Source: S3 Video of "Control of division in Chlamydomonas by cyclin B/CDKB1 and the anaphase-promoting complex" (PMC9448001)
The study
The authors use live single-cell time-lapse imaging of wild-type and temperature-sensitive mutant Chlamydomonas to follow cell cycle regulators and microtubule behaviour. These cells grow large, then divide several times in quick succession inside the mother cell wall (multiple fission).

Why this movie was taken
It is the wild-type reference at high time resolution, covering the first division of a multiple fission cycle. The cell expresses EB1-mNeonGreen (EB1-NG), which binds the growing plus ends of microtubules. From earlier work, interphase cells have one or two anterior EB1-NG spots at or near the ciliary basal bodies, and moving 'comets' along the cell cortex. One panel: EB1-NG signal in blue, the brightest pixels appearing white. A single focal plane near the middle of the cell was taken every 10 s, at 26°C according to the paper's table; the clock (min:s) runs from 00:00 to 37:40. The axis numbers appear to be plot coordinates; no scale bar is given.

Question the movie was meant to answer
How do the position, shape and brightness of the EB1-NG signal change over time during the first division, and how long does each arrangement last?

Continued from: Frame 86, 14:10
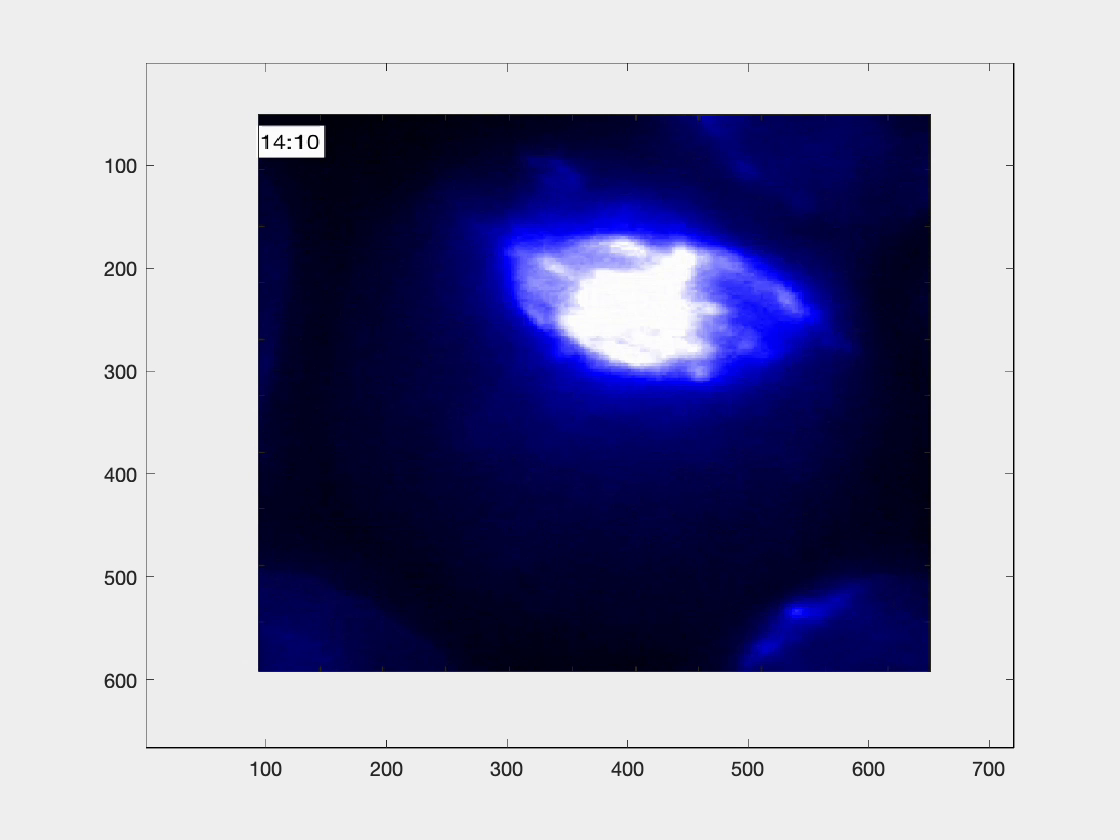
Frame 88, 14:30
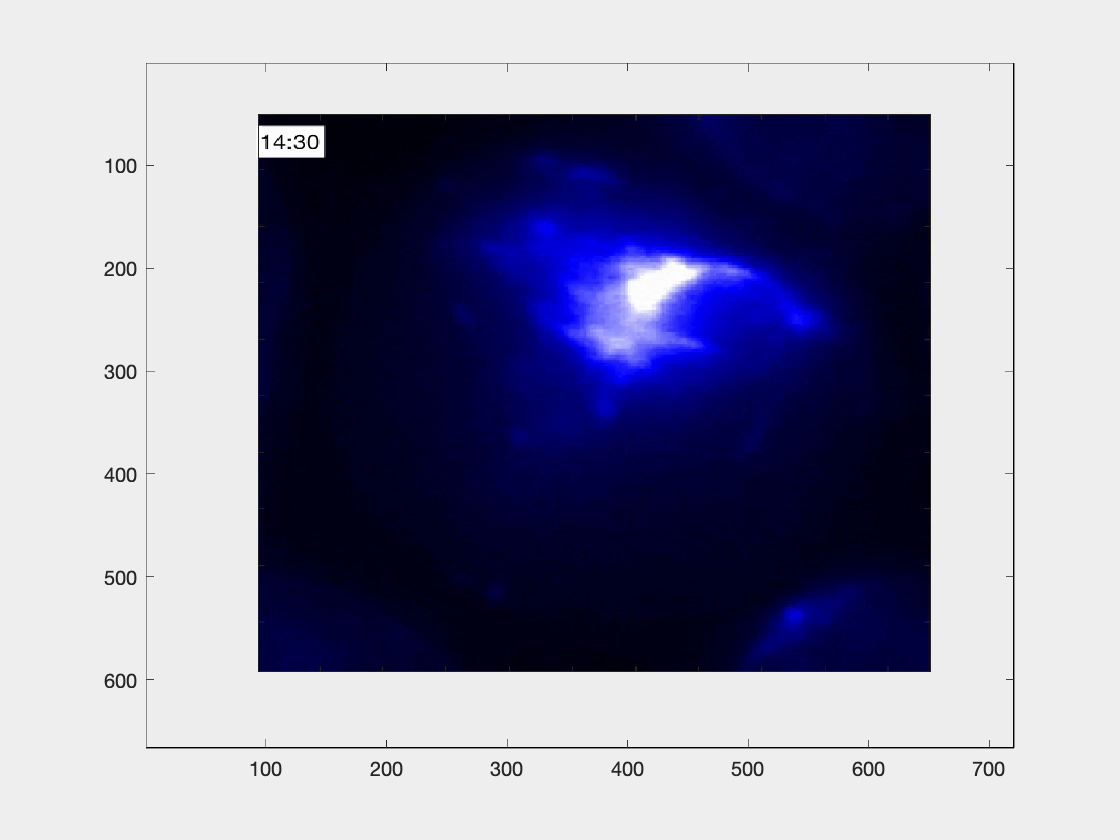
The cell is clearing its half-spindles and restarting microtubule growth in the cytoplasm, as expected of anaphase passing into mitotic exit. In 20 s the broad central EB1-NG block narrows to a plate lying across the spindle axis, brightest on its anterior side. The half-spindles empty of growing ends: one pole breaks into faint scattered spots, while the other stays as a small focus joined to the plate by a thin anterior arc. Neighbouring cells also dim by about a quarter between 14:20 and 14:30, so the abrupt fall in brightness exaggerates the loss. Allowing for that, the bright region shrinks by roughly a quarter over the 20 s, and its change of shape is the firmer evidence.

The plate is probably a midzone of overlapping plus ends between separating chromosomes. Its anterior bias may foreshadow the furrow, which in Chlamydomonas starts anteriorly, but no furrow is visible. The remaining pole barely moves, so this interval adds no clear evidence of further elongation.

Dots now lie near the anterior cortex, beneath the plate and faintly far posterior, with a streak posterior to the surviving pole. Falling mitotic kinase activity would permit such longer growth, though that is inferred.

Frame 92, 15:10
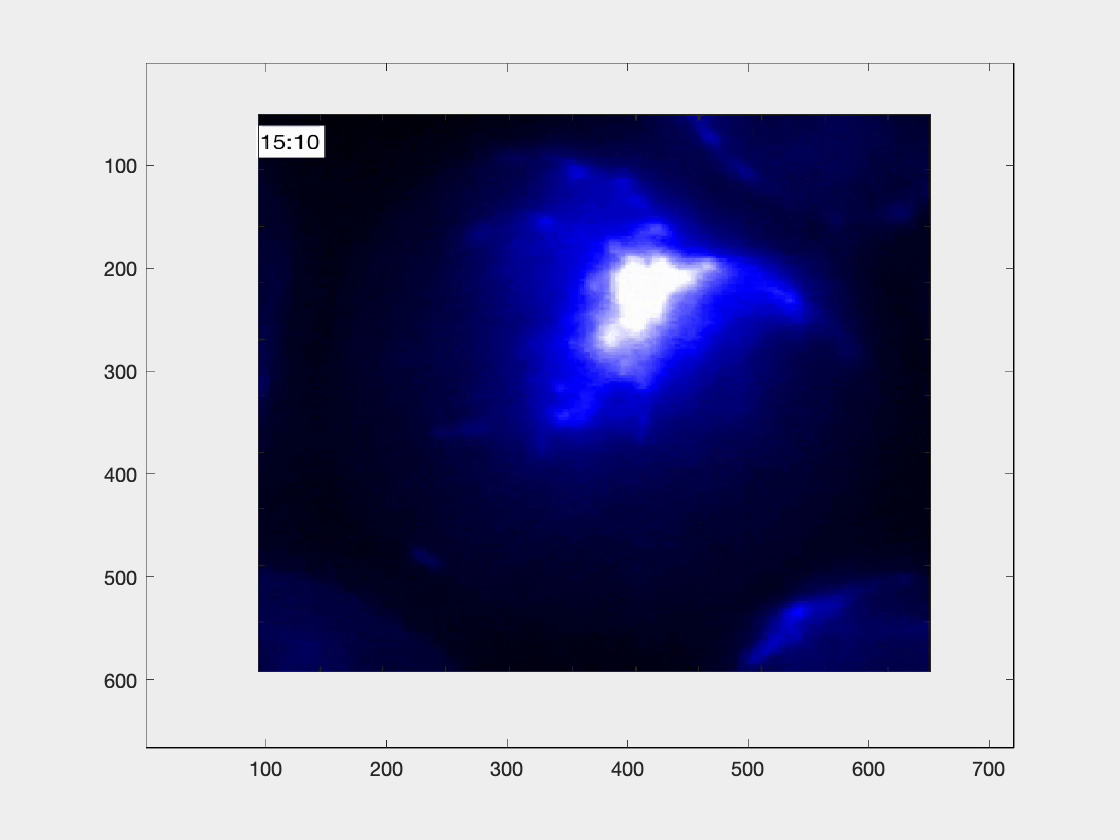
The cell is reshaping what is left at the division plane, probably turning the spindle midzone into the array that accompanies cleavage. The plate's core looks broader and brighter by 15:10, but neighbouring cells brighten just as much, and once that is allowed for the bright region keeps shrinking slowly. What does change is its shape: it narrows along the spindle axis and reaches slightly farther posterior. A fading midzone alone would not be expected to extend, so new growth along the plane is likely, though not yet proven.

Changing rays fan posteriorly from 14:40, and a brighter patch lies beyond the plate at 15:10. On the other side, a knob appears at 15:00 and scattered spots lie between the plate and anterior cortex. Plus ends may thus be spreading along the future cleavage plane, as furrow-associated microtubules do in Chlamydomonas, but the membrane is unlabelled and ingression cannot be judged.

The surviving pole loses its discrete focus, while its arc persists with shifting streaks, one a bright spot at 15:00, as comets would produce. A distant posterior cortical streak at 15:10 fits resumed cytoplasmic growth.

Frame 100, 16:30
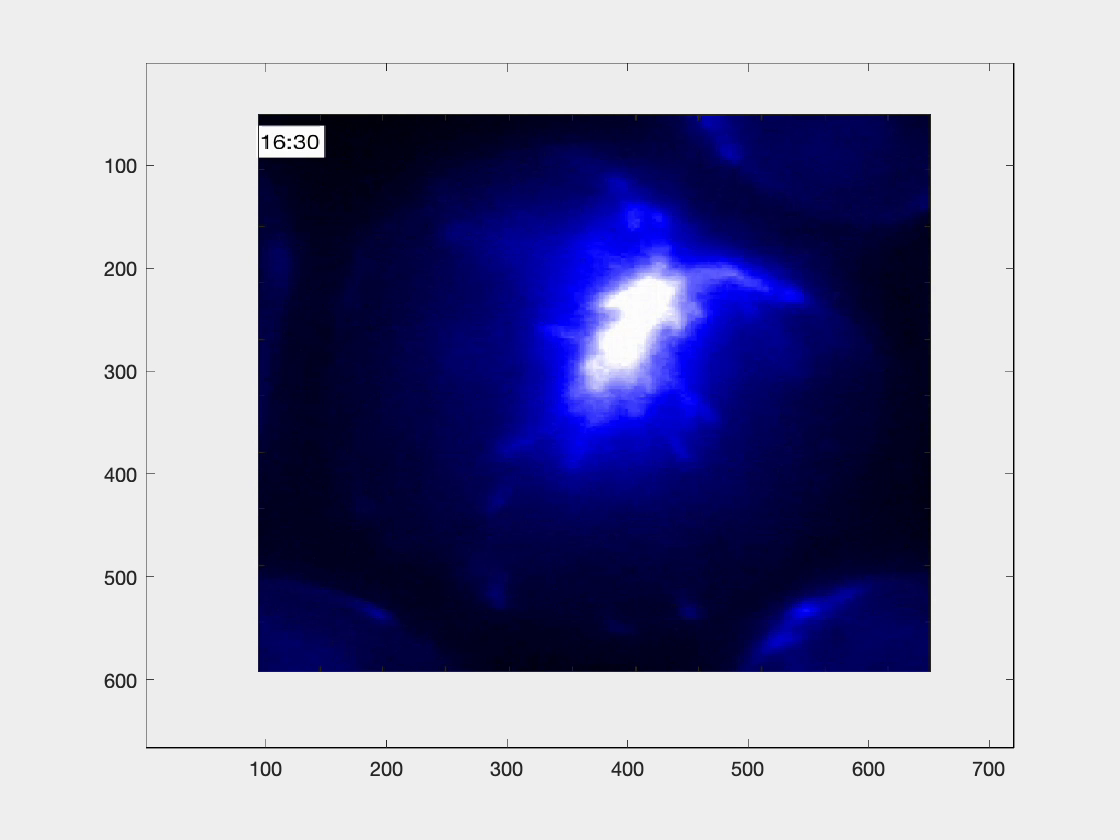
The cell is building a furrow-associated microtubule array while restoring growth around its periphery, as expected once mitosis ends. The posterior part of the plate looks dimmer at 15:20, then recovers. By 16:30 a band runs from the anterior region toward the cell centre, reaching about 5% of the cell's length farther posterior than at 15:10. Neighbouring cells dim and brighten in step with some of the flicker, so it need not mean bursts of growth, but the posterior extension lasts. This favours a cleavage array over a decaying midzone, although without a membrane marker, furrow ingression remains unproven.

Rays fan posteriorly from the band and change between frames, probably exploring cytoplasm ahead of the future furrow. The anterior cortex stays linked to it by shifting streaks, and the flank arc persists with moving bright patches, fitting repeated growth along a lasting track.

Spots also recur along the posterior and lateral margins, several at 16:30. This strengthens the case for renewed cortical growth, though individual comets cannot be followed.

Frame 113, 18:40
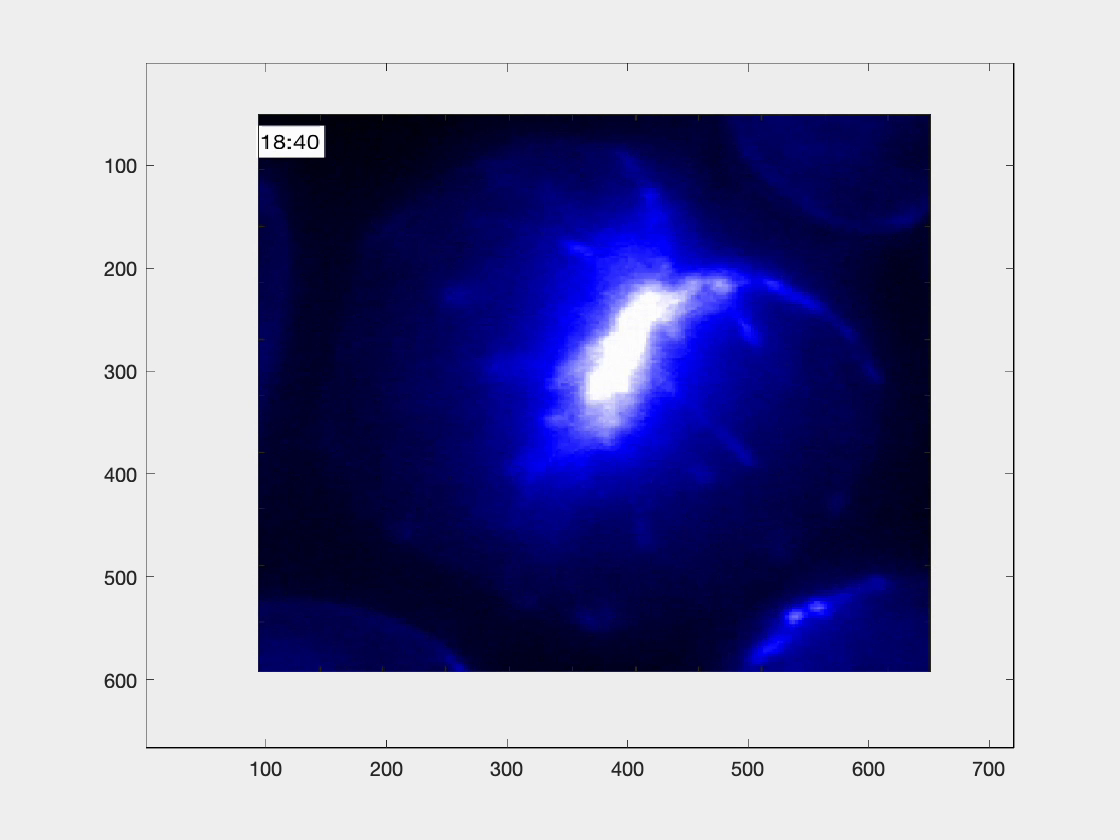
The cell has probably begun cleaving from its anterior side, with microtubule growth concentrated along the new division plane. EB1-NG now outlines two curved surfaces meeting at the band's anterior end. One runs inward from the anterior cortex, clear by 17:40; the other is the flank arc, which reaches much farther around the cell's side by 18:00 and 18:40. The dark notch between them fits a furrow separating two daughter lobes, though the membrane is unlabelled. The arc therefore now looks more like cortical microtubules rimming one lobe than the spindle remnant I suggested earlier.

The band persists for the whole interval, narrowing somewhat, with brief lulls (shorter at 16:50, patchy at 18:20). Its posterior end advances by about a fifth of the band's length and its anterior end sits slightly deeper, as expected if the array moves ahead of the furrow. Continual turnover probably renews it, and microtubules may help position or deliver membrane to the furrow.

Changing streaks in the cell body and spots at the posterior margin show growth continuing outside the band.

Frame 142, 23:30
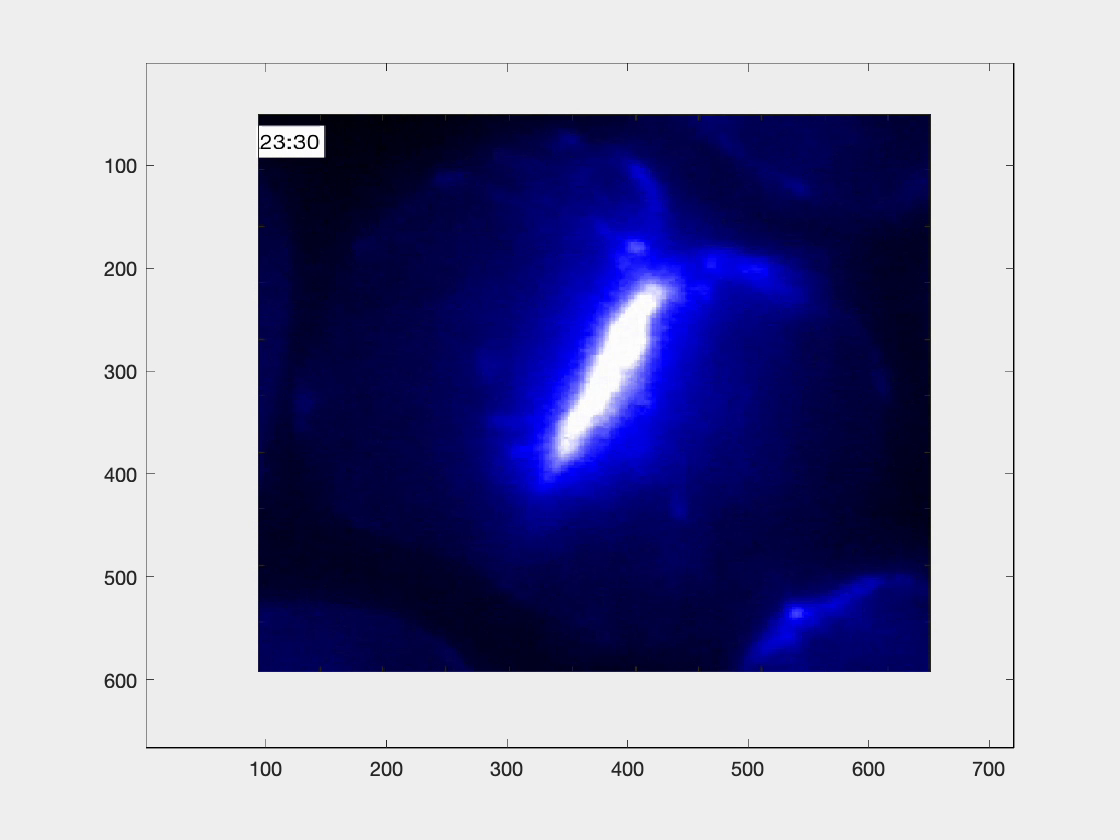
The cell consolidates its cleavage array, drawing microtubule growth into a narrow sheet along the division plane. The ragged EB1-NG band of 18:40 straightens and lengthens by about a third, mostly through its posterior end. Much of this extension is in place by 20:20, then its edges sharpen. This fits the phycoplast, the Chlamydomonas array of microtubules lying in the cleavage plane, seen edge-on. Its persistence for over eight minutes suggests continual renewal.

From 20:20 to 21:50 the band's anterior end forks into two arms that curve along the facing lobe surfaces. By 22:40 the flank arm is patchy and nearly detached, and by 23:30 both are weak. Growth along those surfaces has slackened at least for the moment, while it continues in the plane still to be cut.

Rays into the flank lobe, still present at 21:50, have largely gone by 23:30. The anterior notch persists, without clear net retreat of the band's anterior end. At the opposite margin, where the division plane meets it, the smoothly rounded outline flattens from about 21:00 and is shallowly indented by 23:00, as if cleavage were also starting from the posterior side.

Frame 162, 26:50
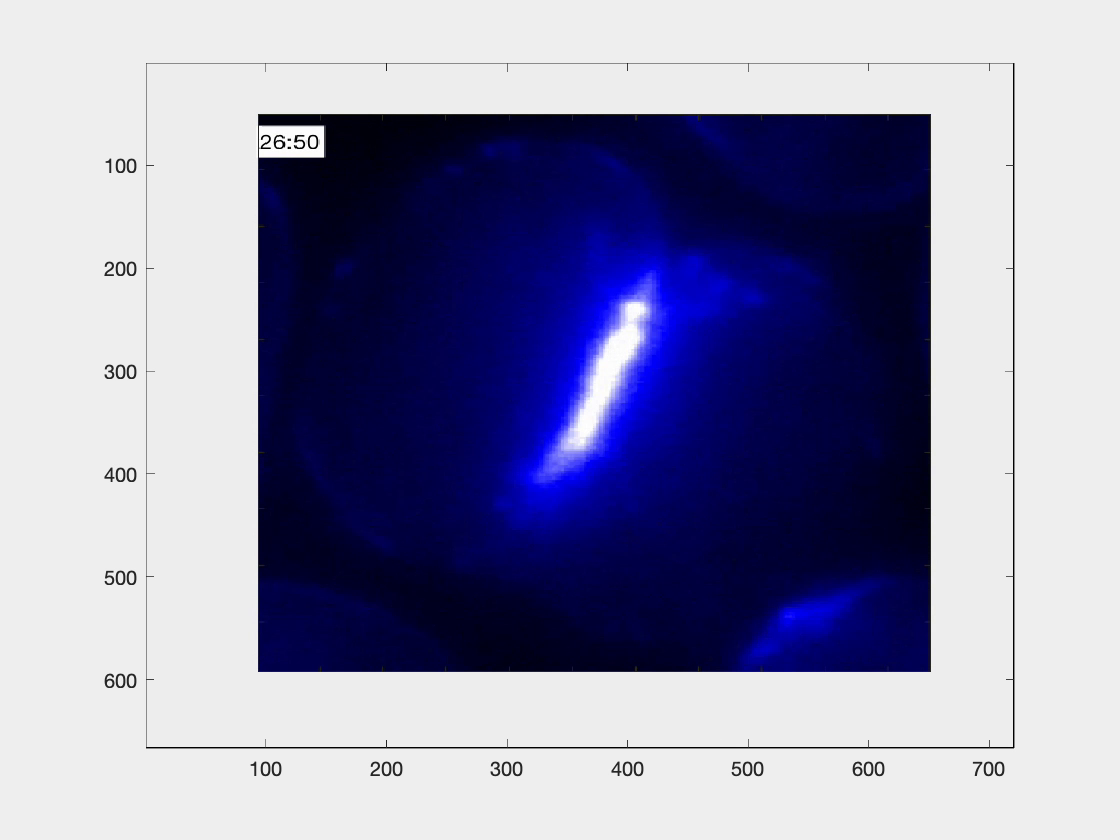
The cell is probably cleaving from both ends of the division plane while it maintains the microtubule array between them. At 25:00 to 26:50 the posterior margin is shallowly indented where the plane meets it, and the band's anterior end has drawn in by about 3% of the cell's length, as an advancing anterior furrow would cause. In a companion wild-type recording with transmitted light, notches open at both ends of the plane and this band lies between them. Here the membrane is unlabelled, so the depth of either furrow is uncertain.

The EB1-NG band has held the division plane for nearly 12 minutes since 15:10. Its length changes little because its posterior end advances by about as much as its anterior end withdraws. By 26:50 it is narrower, gently curved and less uniform, with dimmer tips, although a curved sheet shifting through the focal plane would look similar.

Ahead of the band, two faint rays diverge toward the posterior margin at 25:10, and a dim extension along the plane recurs at 25:40 and 26:20. These fit short-lived exploratory growth. The anterior arms recover at 24:40 and 25:10, then become patchy. Faint cortical spots and rims around both lobes indicate continued peripheral growth.

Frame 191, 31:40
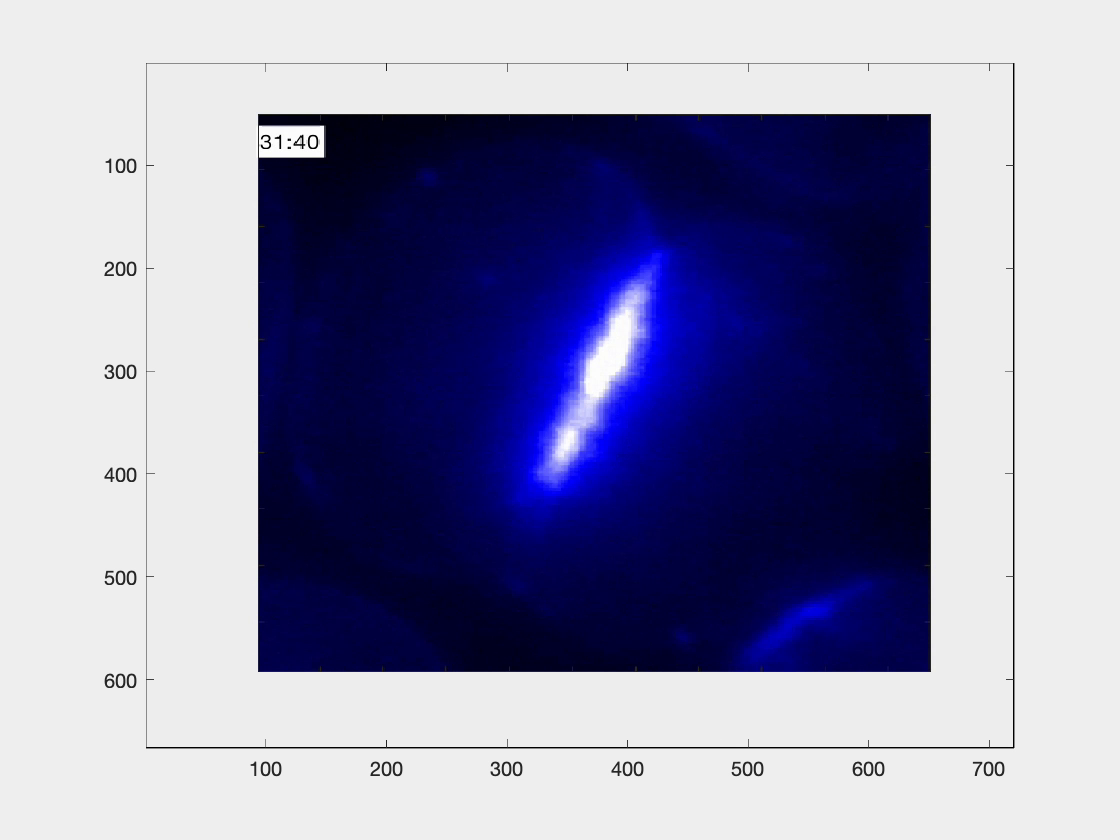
The cell is still maintaining its cleavage array between two indented margins, so division remains in progress. The EB1-NG band has now held the plane for about 16 minutes since 15:10. It straightens early, so the curve at 26:50 was transient. Its anterior end lies deepest from about 28:00 to 31:10, and the posterior indentation is at its clearest, roughly 5% of the cell's length, as expected of furrows closing from both sides. Its posterior tip varies by only a few percent, with no lasting advance toward the margin.

Between 31:10 and 31:40 the anterior end abruptly lies farther out again, toward one lobe's surface, and the other lobe's arm almost disappears. A furrow would not reopen in half a minute, so the sheet has probably tilted or shifted through the focal plane.

The intense core stays continuous until 30:50. At 31:40 a weaker stretch separates it from a small posterior bright patch, as if fewer plus ends were growing there. Neighbours have not dimmed, but a single frame cannot tell decline from a lull. Short rays near the anterior end, clearest at 28:30, and the arms along the lobe surfaces continue to come and go. Completed cleavage is not demonstrated.

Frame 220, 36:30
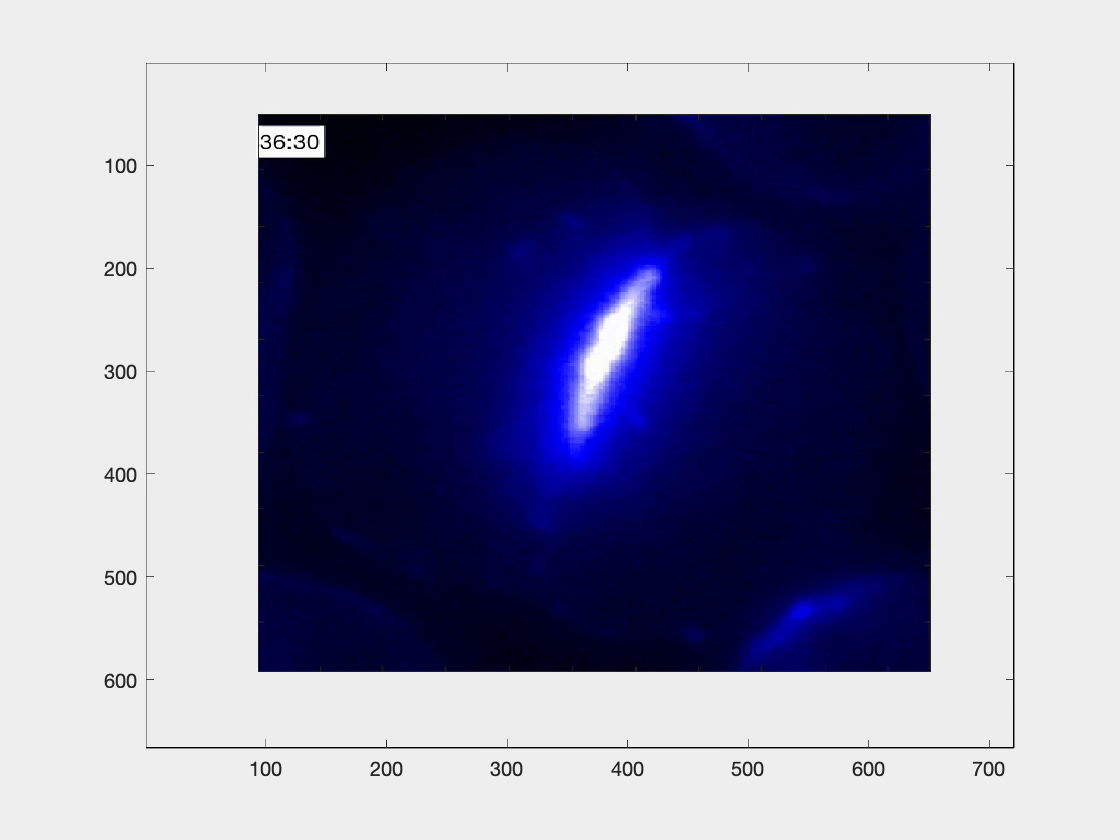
The cell maintains its cleavage array, which shortens slightly toward the end of this interval. By 32:30 the gap seen at 31:40 has filled, and the EB1-NG band holds a steady length to 34:40, broad and with short side rays at 33:20 to 34:00. From 34:50 its posterior end tapers and retreats. Neighbouring cells dim by about 15% over the same time, which exaggerates the change; allowing for that, the band is only about a tenth shorter by 36:30. Its anterior tip does not move deeper and if anything lies slightly farther out.

An anterior furrow alone would consume the band from the other end. Withdrawal from the posterior end fits the indentation still present at the posterior margin, so cleavage may be closing from that side too; fewer ends growing there, or tilting of the sheet out of the plane, could also contribute. Faint spots between the band and the posterior margin at 35:40 and 36:30 suggest some growth continues along that path. The array has persisted for about 21 minutes since 15:10, far longer than the spindle, and completed separation still cannot be shown.

